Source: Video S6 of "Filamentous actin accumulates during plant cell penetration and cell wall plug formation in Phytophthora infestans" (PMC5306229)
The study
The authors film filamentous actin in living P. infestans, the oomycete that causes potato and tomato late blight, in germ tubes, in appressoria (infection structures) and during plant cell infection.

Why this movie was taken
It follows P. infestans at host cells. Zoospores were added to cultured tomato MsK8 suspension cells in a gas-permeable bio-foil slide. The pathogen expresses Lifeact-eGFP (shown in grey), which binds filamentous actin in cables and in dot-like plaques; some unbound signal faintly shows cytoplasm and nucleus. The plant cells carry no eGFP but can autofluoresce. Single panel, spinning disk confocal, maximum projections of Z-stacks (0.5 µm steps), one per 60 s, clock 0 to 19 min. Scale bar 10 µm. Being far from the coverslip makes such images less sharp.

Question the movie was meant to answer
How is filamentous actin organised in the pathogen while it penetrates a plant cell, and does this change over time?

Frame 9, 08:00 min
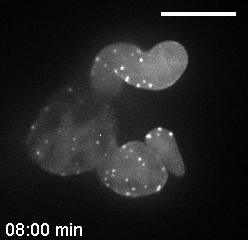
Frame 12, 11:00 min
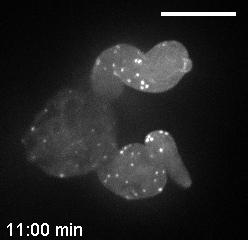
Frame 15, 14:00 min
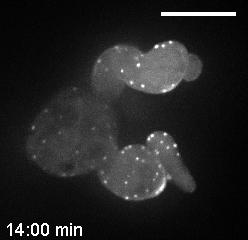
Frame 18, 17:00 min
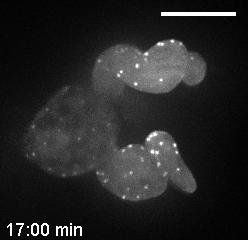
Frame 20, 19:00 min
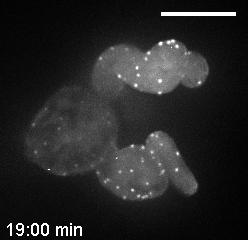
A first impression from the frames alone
Actin crescents form where plaques sat one frame earlier and leave those stretches of cortex cleared. Seen: a pair of plaques on the lobe's lower flank at 13:00 is replaced at 14:00 by an elongated crescent over the same stretch, and at 15:00 that stretch has neither crescent nor plaques. The oval body's margin also has plaques at 13:00, a large crescent at 14:00 and only a thin rim at 15:00. That margin region carried a plaque cluster at 02:00-05:00 too. The notes describe the crescents as bracing or aborted growth. Inference: they may be a plaque turnover event, with plaques spreading or merging into a short-lived sheet that then disassembles. Plaques in this species are known to be long-lived, so a collective removal route would be notable. The evidence is one frame at two sites.

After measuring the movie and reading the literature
Actin flash, then an actin dot is gone
While the late-blight pathogen invaded tomato cells, a bright crescent of actin flashed for about a minute at two places on its edge that carried actin dots, and both places then lacked dots for two to three minutes, but only one of the two dots-to-crescent sites had a long-standing dot and other flashes occur where there are no dots.

What goes against the claim first. The test that would settle it, imaging every few seconds, cannot be run on a movie with one frame per minute. Of seven edge plaques tracked for four or more frames that then ended, only one ended in a crescent. And two of the four actin flashes in this movie began where there were no plaques. Crescents are therefore neither the usual end of plaques nor dependent on them.

What is seen is nevertheless real. On the oval body a plaque had stayed on the margin from frame 5 to frame 14. At 14:00 a crescent 3.4 µm long covers that edge. A thin band remains at 15:00, and from 16:00 the spot contrast at the old site is down at the level of bare rim. On the lobe's lower flank two plaques seen in one frame only are followed by a shorter streak, then by bare cortex for two frames. The two plaque maxima can still be made out inside that streak, and in the oval crescent a weak second maximum near the old plaque leaves the same possibility open.

The two sites differ in weight. On the lobe, stretches this long go from occupied to bare for three frames in 43 of 126 cases, so its clearing is ordinary. On the oval the figure is 17 of 235, seven of them beginning just after the crescent. One site, then, carries the finding.

Could the plaque simply have spread out? Signal above body level rose from 21.1 to 90.8 at the oval and from 3.8 to 15.1 at the lobe within a minute. Most of each crescent is likely newly recruited Lifeact-labelled actin, allowing for contrast-stretched maximum projections. An equally strong flash appears for one frame on the plaque-free lobe tip at 03:00, and a plaque-free apex in another movie flickers similarly. None of the five other movies showed plaque, crescent and bare cortex in sequence, though not every frame was viewed.

The best reading is a short actin burst on lateral cortex, with one long-standing plaque gone afterwards. Cause, trigger and mechanism are untested. I first thought the crescents marked the end of swelling; the timing of that break is not clear enough.

The paper prints this frame as Fig. 7d without comment; it describes penetration accumulations, and plaques that flare and vanish after plugging. A later study shows brief actin asters after contact or laser damage, on plaques or off them. What is left as new is one event; the 2014 plaque paper could not be read.

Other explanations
1. Plaques spread or merge into a sheet (first reader), about 12% as main source of the crescent. For: same place, next frame, then bare. Against: about 4-fold signal rise at 2 of 2 sites; 2 of 4 crescents on plaque-free cortex; maxima persist inside the lobe streak and possibly the oval one. Plaques acting as nucleation sites is not excluded.
2. Coincidence of a burst with ordinary plaque turnover, about 25%. For: 66% (oval) and 32% (lobe) of free-rim stretches this long hold a plaque in other frames, so overlap is expected; 6 of 7 ended tracks end without a crescent; stretches bare at t+2, t+3 and t+4 after being occupied: 43 of 126 (34%) on the lobe. The lobe case is thus ordinary. Against: the same figure is 17 of 235 (7%) on the oval, and 7 of those 17 start at frame 16, just after the crescent; overlapping stretches are not independent.
3. Optical or probe artefact (focus, splice, Lifeact or eGFP brightness), about 5%. Against: confined to two arcs, others unchanged.
4. A shared trigger such as calcium or pressure, about 3%, untested; both crescents peak in the same 60 s frame.

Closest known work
Nearest: PMC5306229 (opened): same strain; transient F-actin at penetration; polymerisation waves; plaques that flare and vanish after plugging. Left as new: one site where a plaque's loss follows a crescent-shaped burst on lateral cortex during invasion.
PMC9187236 (opened, passages only): transient actin asters on contact, and within tens of seconds after laser ablation at plaque or plaque-free targets. Same: short-lived burst independent of plaques. Differs: aster at contact or wound; no plaque clearance from a flank in the passages read.
PMC6033456 (opened, plaque passages): restates long-lived plaques, citing Meijer 2014 (Cell Microbiol), not found in the open collection and not read, the largest gap.
PMC5140269 (opened, passages): calcium-mediated actin reset in mammalian cells; analogy only.

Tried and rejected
Pure conversion: rejected as main source, signal rises about 4-fold. Focus or exposure jump: nothing else changes. Residual plaque under the old site: spot contrast falls to bare-rim level by frame 17, so absence is real. Crescents as a general plaque-removal route: 1 of 7 ended tracks, rejected as general. Swelling stops at the crescent: break timing not clear, dropped. Automatic crescent search across movies: not specific. Travelling wave: frame 15 and 16 arcs overlap (about 20-48°), none resolved. Tests that cannot be run here: seconds-scale imaging, z-sections, summed projections, membrane or calcium markers.

